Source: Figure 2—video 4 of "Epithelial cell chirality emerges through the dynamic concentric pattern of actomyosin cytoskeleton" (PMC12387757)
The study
The authors culture isolated Caco-2 cells, a human epithelial line from a colorectal adenocarcinoma, on collagen-coated glass. They film the nucleus, cytoplasm and cytoskeleton and use inhibitors to ask which cytoskeletal activities matter for how the cell contents behave.

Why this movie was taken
It belongs to an inhibitor series. The cell was treated with CK666 (200 µM in this series), which inhibits the Arp2/3 complex, a driver of actin polymerization. The drug was added about 40 min before imaging, and imaging began about 2–3 h after seeding. Left: differential interference contrast (DIC). Right: Lifeact-RFP (red), which labels F-actin, as a maximum projection of spinning-disk confocal slices (7 planes, 0.5 µm apart). The line with two round ends (red on the left, yellow on the right) joins two manually tracked landmarks in the nucleus (nucleoli). One frame every 15 min; the printed clock runs from 0 to 420 min. Scale bar 20 µm.

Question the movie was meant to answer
With Arp2/3 inhibited, what do the nucleus, the cell edge and the F-actin do over time?

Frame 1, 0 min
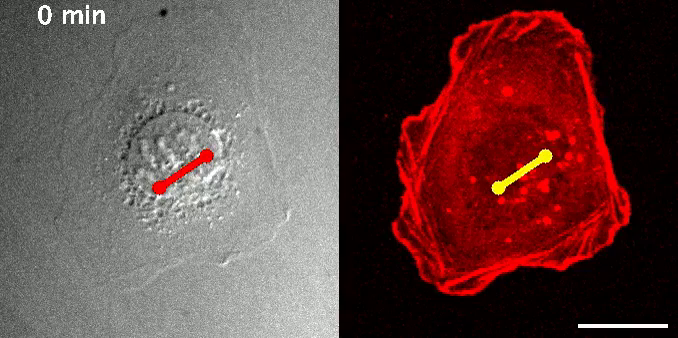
This is a single Caco-2 cell with no neighbours, spread on collagen and held by adhesions to the glass. Normally, Arp2/3 nucleates branched actin that pushes out lamellipodia, while formins build unbranched filaments that myosin II can bundle and pull on. These networks shape the edge and can also move the cytoplasm and nucleus, which connects to the cytoskeleton through its envelope. CK666 should remove mainly the branched part, so the movie asks what the remaining actin can do. The two tracked nucleoli give the nucleus an orientation, so turning of their axis would report nuclear rotation; one frame cannot show any.

After about 40 min in the drug, the cell is still well spread, roughly 50 by 60 µm, so it has not collapsed. Lifeact marks thick F-actin bundles along its sides, joining at the corners. The straight to inward-curving edges between corners suggest arcs under tension, probably from myosin II, anchored at corner adhesions. Outside them, shorter bundles slant across the margin, and about three quarters of this oblique F-actin reaches outward in the clockwise sense, so the margin already has a handedness. Protrusions are narrow and uneven, with no broad, smooth lamellipodium, as expected with Arp2/3 inhibited; an untreated cell filmed in the same study has a thin bright F-actin rim instead. The nucleus lies centrally, ringed by granular organelles. Lifeact puncta nearby may be actin on vesicles or probe aggregates.

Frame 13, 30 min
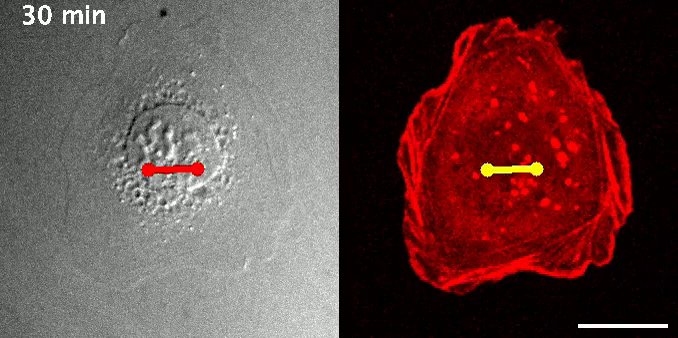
The nucleus is turning while the cell stays spread in place, so Arp2/3 inhibition has not abolished nuclear movement. The nucleolar axis swings clockwise by about 33° with little displacement of the nucleus. The landmarks seem to draw closer, but they follow straight paths between widely spaced tracking fixes, which shortens the pair during a turn, so this is not evidence of tilt. The granular organelles around the nucleus shift clockwise as well, by roughly 25°, so the nearby cytoplasm turns with the nucleus. Unbranched actin with myosin II could supply the torque, as could microtubule motors pulling on the envelope; these frames cannot separate them.

The edge remodels locally. On one flank, the cell extends about 4 µm beyond its formerly straight peripheral bundle, first as a small bulge and then along most of that side, with new Lifeact-rich cables in the added strip. The neighbouring upper corner pulls in by up to about 6 µm, suggesting adhesion loss under tension. Formin-driven assembly or residual Arp2/3 activity could support this uneven protrusion. The Lifeact puncta rearrange around the nucleus, but individual ones cannot be followed at 15-min spacing.

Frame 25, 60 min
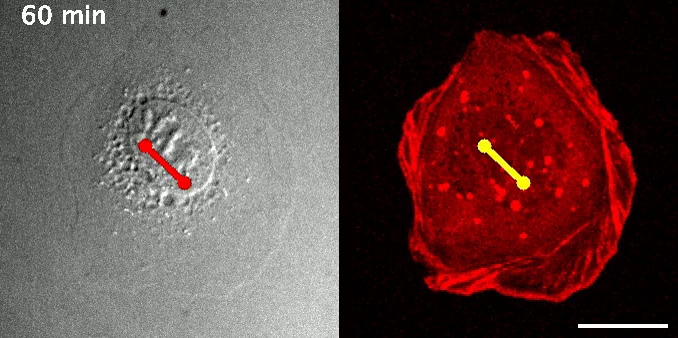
The nucleus keeps turning in the same direction. Its nucleolar axis swings clockwise by about another 45°, making about 78° since the start. The elongated nucleolar streaks, upright half an hour ago, now lean clockwise too, so the whole nuclear interior turns rather than two nucleoli drifting. Both landmarks circle a nucleus that stays near the cell centre, so this is rotation rather than migration. An hour of turning one way suggests a sustained torque rather than random jostling, and it needs little Arp2/3 activity if CK666 is fully effective. Organelles around the nucleus shift clockwise by a similar amount, roughly 40°, so nucleus and nearby cytoplasm move together. The source of the torque remains unresolved.

The cell also exchanges one part of its margin for another. It protrudes by up to about 6 µm along the lower right side, leaving the older bundle as an inner chord crossed by oblique F-actin ribs that slant outward in the clockwise sense. Meanwhile, the upper left flap and lower left corner retract. This probably reflects unbranched actin assembly in some sectors and myosin-driven pulling with adhesion release in others.

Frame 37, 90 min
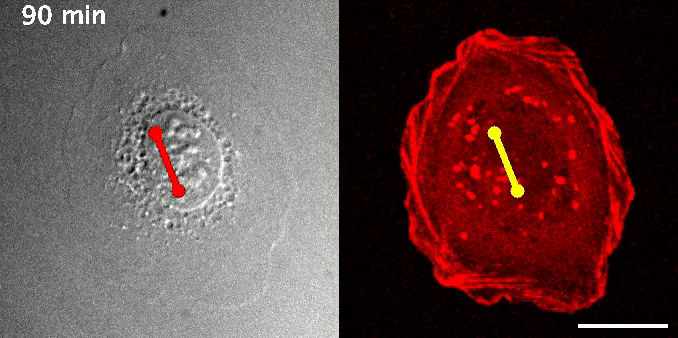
The nucleus keeps turning clockwise but slows: its nucleolar axis swings roughly 25° against 45° in the previous half hour, bringing the total to about 103°. The landmark pair also passes from the lower left toward the left flank of the nucleus, and the bright nucleolar streaks swing from oblique toward horizontal, as expected if the whole nucleus turns rather than the nucleoli drifting alone. The thickest part of the organelle ring moves the same way, from below the nucleus to its left, so the surrounding cytoplasm is still turning with it. Weaker driving torque or greater drag could explain the slowing.

The peripheral actin is replaced as the cell stays spread. The inner chord and oblique ribs at the lower right fade by 75 min and are largely gone by 90, while that corner advances by up to about 4 µm. At the lower left, the cell aligns its cables into a parallel bundle along the base, probably through myosin-driven contraction. The edge beyond it becomes scalloped. The upper left, which had retracted, fills out again, so edge gains and losses remain local and reversible.

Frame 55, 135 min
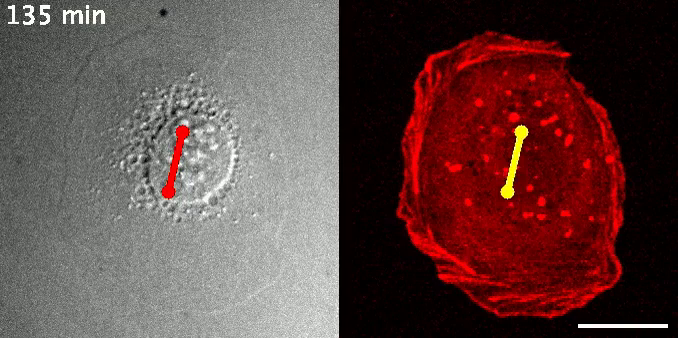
The nucleus keeps turning clockwise and picks up speed again: its nucleolar axis swings about 10° per 15 min until 120 min, then about 16°, bringing the total to nearly 140°. The earlier slowing was therefore a lull rather than the torque running out. Landmark separation stays near 14 µm, which fits a largely rigid turn, and the nucleus shifts only about 2 µm. The thickest part of the organelle ring swings from the left of the nucleus to its upper left, and the Lifeact puncta crowded on the left at 90 min give way to a crowd at the upper left by 120 min, so the cytoplasm is carried round with the nucleus.

The cell meanwhile rebuilds its peripheral actin. Its scalloped base fills out into a smooth, convex margin a few micrometres further out, and by 120 min a broad band of near-parallel F-actin cables spans it, probably formin-built filaments gathered by myosin II. The upper left also advances. At the upper right, a thick cable now ends at a sharp corner, probably an adhesion, and the edge just below draws in. Strong rotation thus coexists with uneven edge remodelling, but nothing here shows that one drives the other.

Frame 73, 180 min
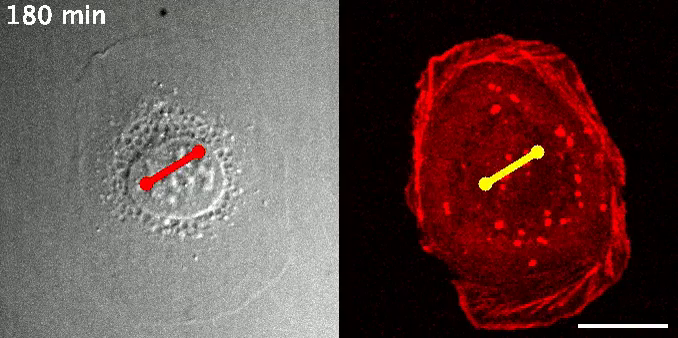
The nucleus passes half a turn: its nucleolar axis swings clockwise by about 45° over these 45 min, bringing the total to roughly 183°. The landmarks move in equal straight steps between tracking fixes, so only this average rate is reported, not how steady the drive is. The nucleus also drifts about 5 µm toward the lower left, so rotation is combined with modest translation. The cytoplasm turns too: organelle granules shift clockwise by roughly 30°, and Lifeact puncta crowded at the upper right at 150 min lie mainly down the right side by 180, as a group circling the nucleus. The organelles also spread into a fuller ring, perhaps because the shifting nucleus displaces them.

The margin is remodelled in local patches. By 150 min the cell fills the notch below the sharp upper right corner and pushes out its lower right flank by about 3 µm, and F-actin bundles run along that side. At the lower left, its diagonal cable thins and disappears as the edge draws in, probably through adhesion release and bundle disassembly. The neighbouring base advances a few micrometres, sharpening the concavity, and its near-parallel cables become oblique, slanting outward in the clockwise sense. No single fixed bundle pattern therefore seems necessary for sustained rotation.

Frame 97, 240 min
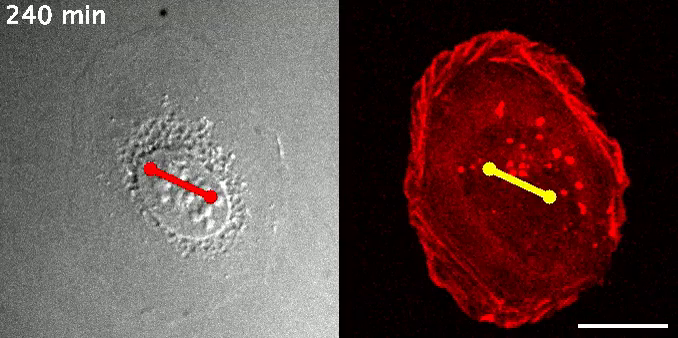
The nucleus keeps turning for another hour at nearly the same average rate: its nucleolar axis swings clockwise by about 56°, bringing the total to roughly 240°. The slightly oval nuclear outline tilts the same way, supporting whole-nucleus rotation. Landmark separation stays near 13-15 µm, so any tilt or stretching is small. The nucleus also drifts about 4 µm toward the cell's base. The organelles continue clockwise as well, by roughly 35-40°, and their thickest part moves from the upper left of the nucleus to above it. The nucleus shifting away would crowd them on that side too, so turning and displacement probably both contribute. Lifeact puncta likewise become concentrated above and to its right.

Meanwhile the cell refills the notch at its lower left, mostly between 210 and 225 min, and lays long parallel cables across the new margin, probably by unbranched assembly and myosin-driven bundling. The lower right corner draws in and its oblique cables fade. The long upper-left cable gives way to shorter oblique bundles. Rotation thus continues through another edge reorganisation, which argues against dependence on one particular peripheral bundle.

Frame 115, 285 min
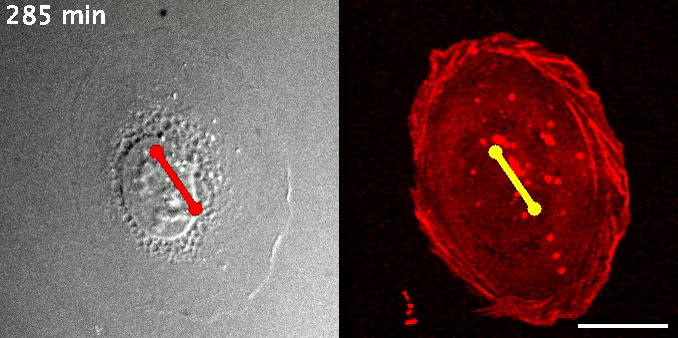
The nucleus continues past three-quarters of a turn, but more slowly. Its nucleolar axis swings clockwise by about 10° per 15 min, bringing the total to roughly 270°; less drive or more drag could explain the decline. Landmark separation stays near 15-16 µm, while the nucleus drifts about 5 µm toward the cell's left flank. The organelles keep circling: their granules shift clockwise by roughly 45°, and the thickest part of the ring swings from above the nucleus to its upper right. They move at least as far as the nucleus turns, so they are not simply left behind by its drift. The cytoplasm therefore probably shares the driving force rather than trailing a nucleus that turns alone.

The cell meanwhile smooths its outline toward an oval. At the lower right, the edge advances a few micrometres by 285 min and rounds out as long curved F-actin cables form along it, probably through unbranched assembly and myosin-driven alignment. Cables at the upper right splay apart, leaving an inner arc. The lower left flap retracts by up to about 5 µm by 285 min, drawing the edge close to its parallel bundle.

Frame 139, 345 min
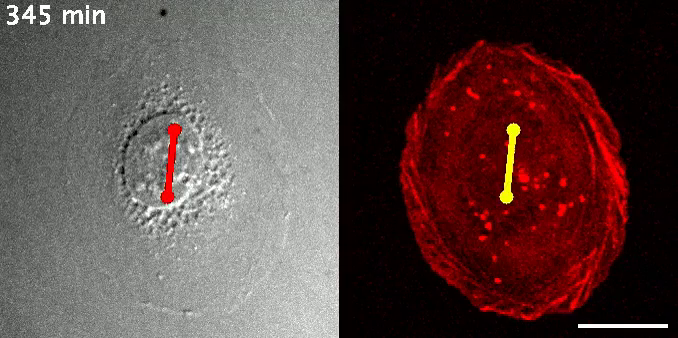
The nucleus keeps its clockwise turn going, and the recent slowing stops. Its nucleolar axis swings about 40° in this hour, bringing the total to roughly 310°. Landmark separation stays near 15-16 µm. The nucleus also moves about 6 µm toward the cell's upper end, passing clockwise around the cell centre from its lower left to its upper left.

The cytoplasm turns by a similar amount. Organelle granules shift clockwise by roughly 45°, and the thickest part of their ring moves from the upper right of the nucleus to its lower right. Lifeact puncta on the right shift downward while those below shift leftward, so as groups they circle the same way. Displacement by the nucleus alone cannot explain this circling; nucleus and cytoplasm turn together, and either could be dragging the other. Puncta that appear in the upper cytoplasm at 345 min have no clear origin.

The cell fills out its lower left beyond the old bundle, whose cables become shorter and fainter, probably through unbranched assembly and bundle disassembly. At the upper left, a long straight cable forms by 330 min, then weakens as the edge draws in, while the right-hand bundles persist.

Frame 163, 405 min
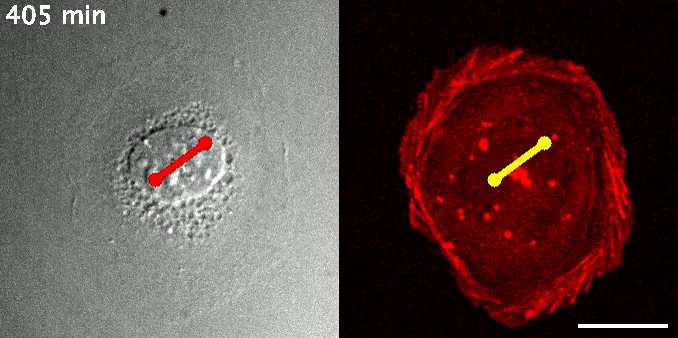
The nucleus has almost completed a full turn: its nucleolar axis swings clockwise by about 48° in the hour, bringing the total to roughly 357°. Landmark separation stays near 13-14 µm. The nuclear outline drifts about 4 µm back toward the cell's middle and right, a small move beside the turn. With CK666 present throughout, sustained rotation probably needs little branched actin, if inhibition is effective.

The cytoplasm continues to turn with the nucleus, its organelle granules shifting clockwise by roughly 40°. Organelles thickest at the lower right are now thickest below it, and Lifeact puncta, as groups, shift from right to below and from below toward the left and upper left. A persistent cluster stays near the centre of rotation. What drives this shared motion remains unresolved.

The cell loses its smooth oval. Its lower left retracts by up to about 4 µm to a straight bundle, suggesting tension and adhesion release. The upper left gains thick oblique cables by 405 min with little net advance of its edge, while the upper right pushes out by about 1 µm. The lower right becomes a corner crossed by oblique bundles. These cables mostly slant outward in the clockwise sense.

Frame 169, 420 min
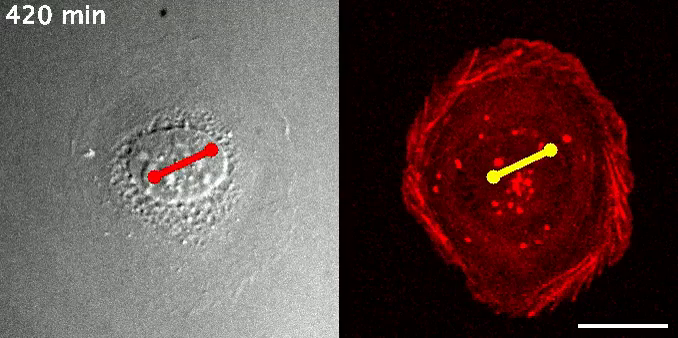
The nucleus passes one full turn: its nucleolar axis swings clockwise by another 11° or so, bringing the total to roughly 370° in 7 h. The landmark pair now straddles the nuclear centre, whereas it lay about 5 µm to one side at 0 min, so the nucleoli have shifted within the nucleus or it has tilted. The turn itself is supported independently, because the thickest part of the organelle ring has also gone once round, from below the nucleus back to below it. With CK666 present, the cell can evidently sustain one-way torque despite inhibited, though possibly not abolished, Arp2/3 activity.

Lifeact puncta on the left shift upward as a group, so the cytoplasm still turns with the nucleus. The compact central cluster loosens into separate puncta, perhaps vesicles spreading apart.

The cell advances its top by about 2-3 µm while its lowest tip draws in. Many peripheral bundles at the upper left, right and lower right slant outward in the clockwise sense, a bias the margin has kept since 0 min. In fibroblasts, formin-dependent actin fibres tilt into a chiral swirl [PMC9922260], and in latrunculin-treated keratinocytes the nucleus follows such a swirl [PMC6432717]; a similar unbranched network might bias the turn here, but microtubule motors remain possible.

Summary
This lone Caco-2 cell turns its nucleus clockwise through about 370° in 7 h while staying spread in place, with Arp2/3 inhibited. The nucleolar axis turns fastest in the first hour (about 78°), lulls to about 10° per 15 min between 75 and 120 min, recovers to about 15° until 210 min, then averages 10-13°. It never visibly reverses; the landmarks are interpolated between fixes often about 45 min apart, so shorter changes in rate are not resolved. The cytoplasm turns with the nucleus throughout: perinuclear organelles shift clockwise from the first half hour, and the thickest part of their ring goes once round, below, left, above, right and below again. The nuclear centre stays within a few micrometres of the cell centre, and from about 240 to 360 min it circles that centre clockwise as well.

The edge remodels in local patches. Sectors advance and retract by up to 4-6 µm, notably at the lower left, probably through unbranched actin assembly, myosin II tension and adhesion turnover. The cornered outline at 0 min smooths to an oval by 285-345 min, then becomes angular again. Individual bundles come and go, but those crossing the margin keep a net clockwise-outward slant from first frame to last. The torque's source remains unknown.

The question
With CK666 present, the nucleus keeps rotating one way through a full turn (0, 90, 180, 345 and 420 min). The cell edge stays spread but uneven, with local protrusions and retractions and no sustained broad lamellipodium. F-actin persists as peripheral bundles that dissolve and re-form, with about 60-75% of the oblique F-actin slanting clockwise in every frame.

The movie answers the descriptive question clearly for the nucleus, edge and bundles. It answers only partly whether Arp2/3 matters: inhibition is not checked, and this is one cell. An untreated cell filmed in the same study also turns clockwise, by about 590° in 7 h. High Arp2/3 activity is therefore probably dispensable for rotation, but whether its loss slows rotation cannot be judged from one cell each.

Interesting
1. The marginal bundles have the same handedness as the rotation from 0 to 420 min, despite constant turnover. A chiral, formin-dependent network might bias the turn, as in fibroblasts [PMC9922260]; in latrunculin-treated keratinocytes, the nucleus follows a clockwise actin swirl [PMC6432717]. Confidence is moderate for the shared handedness in this cell, and low for cause, because rotation could itself tilt the bundles. Test handedness across many cells, with formin or myosin II inhibition.

2. Nucleus and cytoplasm turn together. Cytoplasmic flow might carry the nucleus, or the nucleus might drag its surroundings. Confidence is high for shared motion, and low for its cause; organelles turning as far as the nucleus slightly favours a drive on the whole cytoplasm. Track organelles every few seconds, and disrupt LINC complexes (which link nucleus to cytoskeleton), or remove the nucleus and look for continued flow.

3. Rotation persists while individual bundles and corners come and go, so the torque may be spread through the cell. Confidence is moderate that no single bundle is needed. Microtubule motors look less likely as the only drive, because a nocodazole-treated cell in the same study still turns its nucleus clockwise by about 250° in 5 h, if its microtubules were lost. Cut bundles with a laser, or combine CK666 with microtubule depolymerization, while tracking the nucleus.

